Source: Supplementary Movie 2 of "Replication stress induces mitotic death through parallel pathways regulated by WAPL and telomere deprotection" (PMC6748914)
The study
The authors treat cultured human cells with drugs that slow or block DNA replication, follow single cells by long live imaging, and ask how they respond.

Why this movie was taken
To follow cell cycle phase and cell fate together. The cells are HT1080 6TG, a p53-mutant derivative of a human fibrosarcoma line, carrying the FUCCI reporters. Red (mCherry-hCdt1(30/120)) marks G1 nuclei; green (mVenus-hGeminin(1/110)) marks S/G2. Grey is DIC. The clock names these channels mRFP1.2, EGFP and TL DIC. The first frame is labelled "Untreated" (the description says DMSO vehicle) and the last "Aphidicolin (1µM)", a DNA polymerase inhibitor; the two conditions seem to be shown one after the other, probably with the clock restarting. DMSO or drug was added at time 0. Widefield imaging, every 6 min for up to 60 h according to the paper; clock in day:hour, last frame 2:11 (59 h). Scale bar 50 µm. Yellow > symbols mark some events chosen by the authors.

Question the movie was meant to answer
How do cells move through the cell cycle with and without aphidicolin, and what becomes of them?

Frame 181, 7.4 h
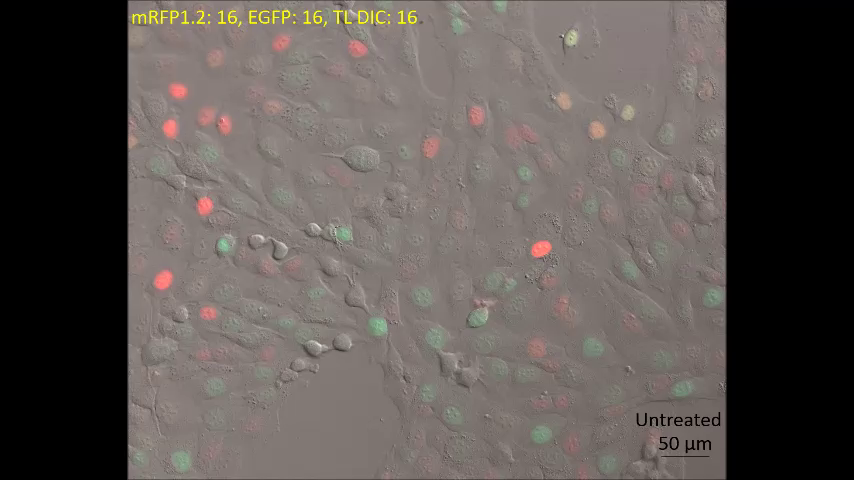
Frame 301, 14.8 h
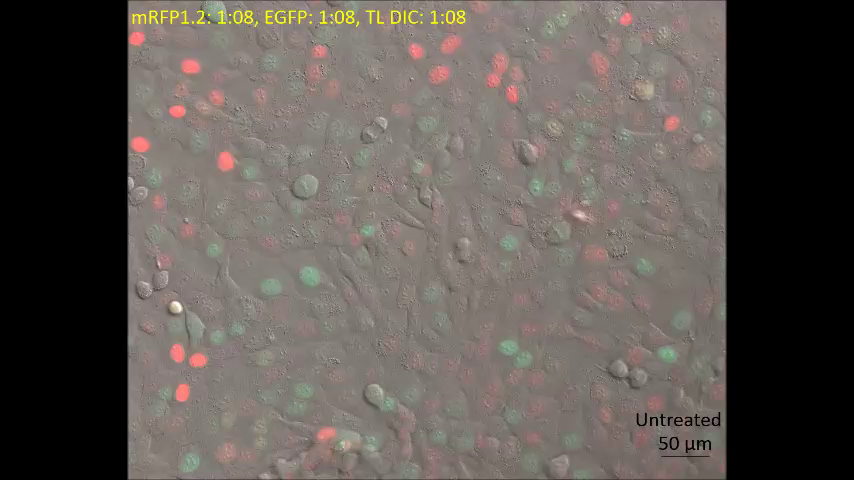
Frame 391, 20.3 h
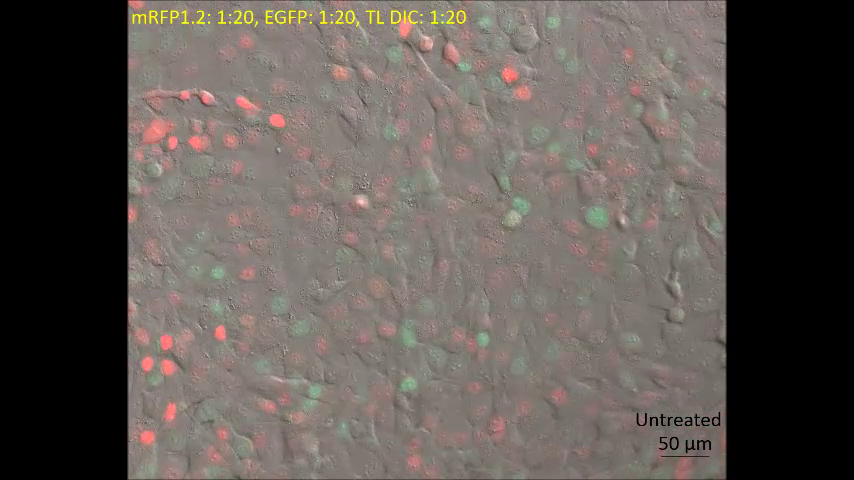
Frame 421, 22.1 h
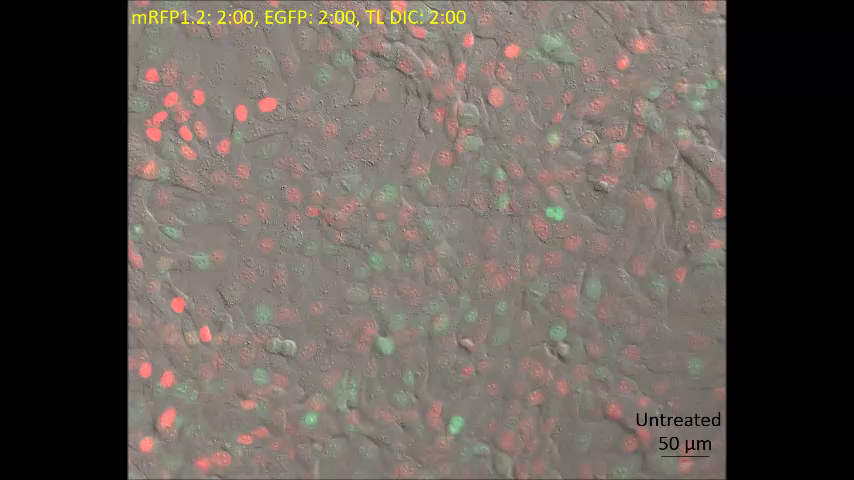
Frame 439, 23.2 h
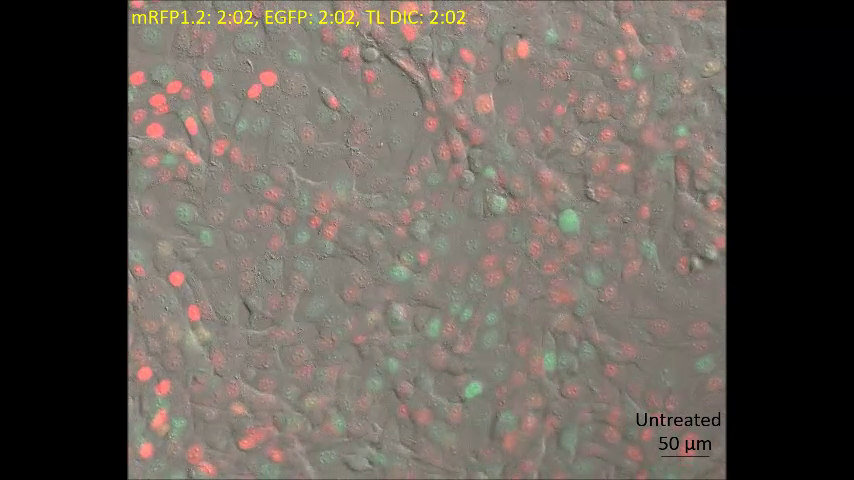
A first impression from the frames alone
HCdt1-bright cells divide repeatedly with almost no visible geminin phase. FUCCI logic predicts hCdt1 loss before S phase and geminin before division. These cells keep intense nuclear hCdt1. It fills the cell body, probably when the envelope opens, and is then found in two small bright nuclei. The next round follows about 15 to 17 h later, with only a slight green rise. They are therefore cycling while reading as G1. Inference: the reporter is overexpressed and saturates SCF-Skp2 (possibly a high-copy subclone), the degron is mutated or Skp2 activity is low, with geminin weakly expressed or masked. Any G1 count from this line would include them. The mismatch is clear in the frames; its cause is not.

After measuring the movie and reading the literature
Brightest red "G1" cells divide while still red
In one untreated field, about a dozen divisions came from cells whose very bright red "G1" label never visibly disappeared, so in this minority colour alone misreads the cell cycle phase; why the label persists is untested.

In FUCCI cells the red hCdt1 fragment should disappear at S-phase entry and stay absent until after mitosis. In the untreated field, a minority of very bright red cells do not do this. About 12-13 intensely red divisions, counted by eye to frame 400, show red flooding the cell when the envelope opens, then cleavage into two small bright red nuclei. About five intermediate cells also keep red. All three cells of the named group divide, 15.2-17.9 h after their parents' envelope breakdown. This is division, not crossing cells.

Display clipping could hide a shallow dip. But in three of three isolated cells the spread, unclipped red just after envelope breakdown roughly equals or exceeds the nuclear total just before, so near-total loss did not happen in them. Ordinary rounded cells, chosen as not red, give a baseline without red (11 of 11).

Green is weaker evidence. It rises slightly late in the cycle (median +2.9, but 2 of 11 fall). Red mitotic cells read about zero; so do 3 of 11 ordinary rounded cells, and strong red biases green downward. Weak geminin is shown; absent geminin is not.

The cause is untested: copy number, reporter sequence, DNA content and raw intensities are not available. The line makes a reporter fault likely: two lentiviruses, bulk sorting, no cloning described. Over-expression beyond what Skp2 can remove is somewhat favoured. One result speaks against it: in the aphidicolin half, 8 of 10 comparably bright early cells hold red on a plateau and then clear it within about 3-5 h, ending at 10-28 h. That looks like ordinary G1 exit, within the G1 range in Fig. 2b. Comparable displayed brightness can thus be cleared quickly, so the persistent lineages either have much higher true levels or carry a defective degron. One moderately red untreated cell also dimmed. Not every bright red cell in this line misreads.

The authors scored phase by colour and report that progression was confirmed. Fig. 2b shows no red-to-mitosis bar, and Supplementary Fig. 3 and the review file add none. Whether these cells were excluded is not stated. The main conclusion rests on mitotic morphology and is not challenged here.

The nearest paper opened, PMC4178124, has rare red EdU-positive cells, attributed to a brief lag. New here is only persistence through mitosis by lineage, in one field. It did not recur in the aphidicolin field and cannot be tested in the other movies. It is a useful caution about a foreseeable reporter failure.

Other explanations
1. Degron-damaged or truncated hCdt1 provirus in one or a few founders (about 30%). For: no visible fall in the dividing lineages, clustering on the left, and normal clearance in comparably bright aphidicolin cells. Against: retention also in about 5 intermediate cells elsewhere in the field, needing more than one founder. Untested.
2. Low Skp2 or other true cell biology (about 10%). For: would stabilise hCdt1. Against: cycle length looks ordinary. Untested.
3. Display clipping hides a normal trough (<5%). Against: unclipped red just after NEBD in 3 of 3 isolated cells. A modest dip is not excluded.
4. Crossing cells (<1%): excluded by NEBD and furrows.
5. No geminin provirus: explains weak green, not retained red; the mVenus-first sort argues against it. Compatible with 1 and the main model.
6. G0-like accumulation: rejected for these lineages; daughters are bright soon after birth and divide on schedule.

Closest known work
Nearest opened: PMC4178124, EndoC-betaH2 FUCCI: rare EdU-positive orange-only cells, explained by a short lag in hCdt1 proteolysis; normal cells are dark for hours after mitosis. Same: red during DNA synthesis. Left as new: red kept through mitosis and into a further cycle, by lineage.
PMC3774768 (opened): hCdt1 brightness differs between G0 and G1, and transgene expression is heterogeneous with some cells failing to express a probe. Differs: their brightest cells are quiescent.
PMC10958192 (opened): SCF-Skp2 control of hCdt1(30/120); tandem probes and limiting-dilution clones. No persistent-red dividing cells in passages read.
PMC6251881 (opened): knock-in reporter; not shown in passages read.
From memory, untested: warnings that over-expressed FUCCI probes overwhelm their ligases.

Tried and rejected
I first read the aphidicolin fading as support for saturation; on rechecking the traces the fall is fast and follows a plateau, so it counts against saturation or is neutral. First montage used a crop over the black border, redone. Detections near the clock were yellow text and were ignored. Automatic 'faded' calls were checked by eye: deaths, merges and label overlap. Dim-versus-bright track comparison was inconclusive, because most dim tracks end under threshold. Integrated-red traces of crowded cells (C4, f397) were contaminated and not used. Green after aphidicolin track ends uses a fixed last position and was not interpreted. Nine searches found no direct report.

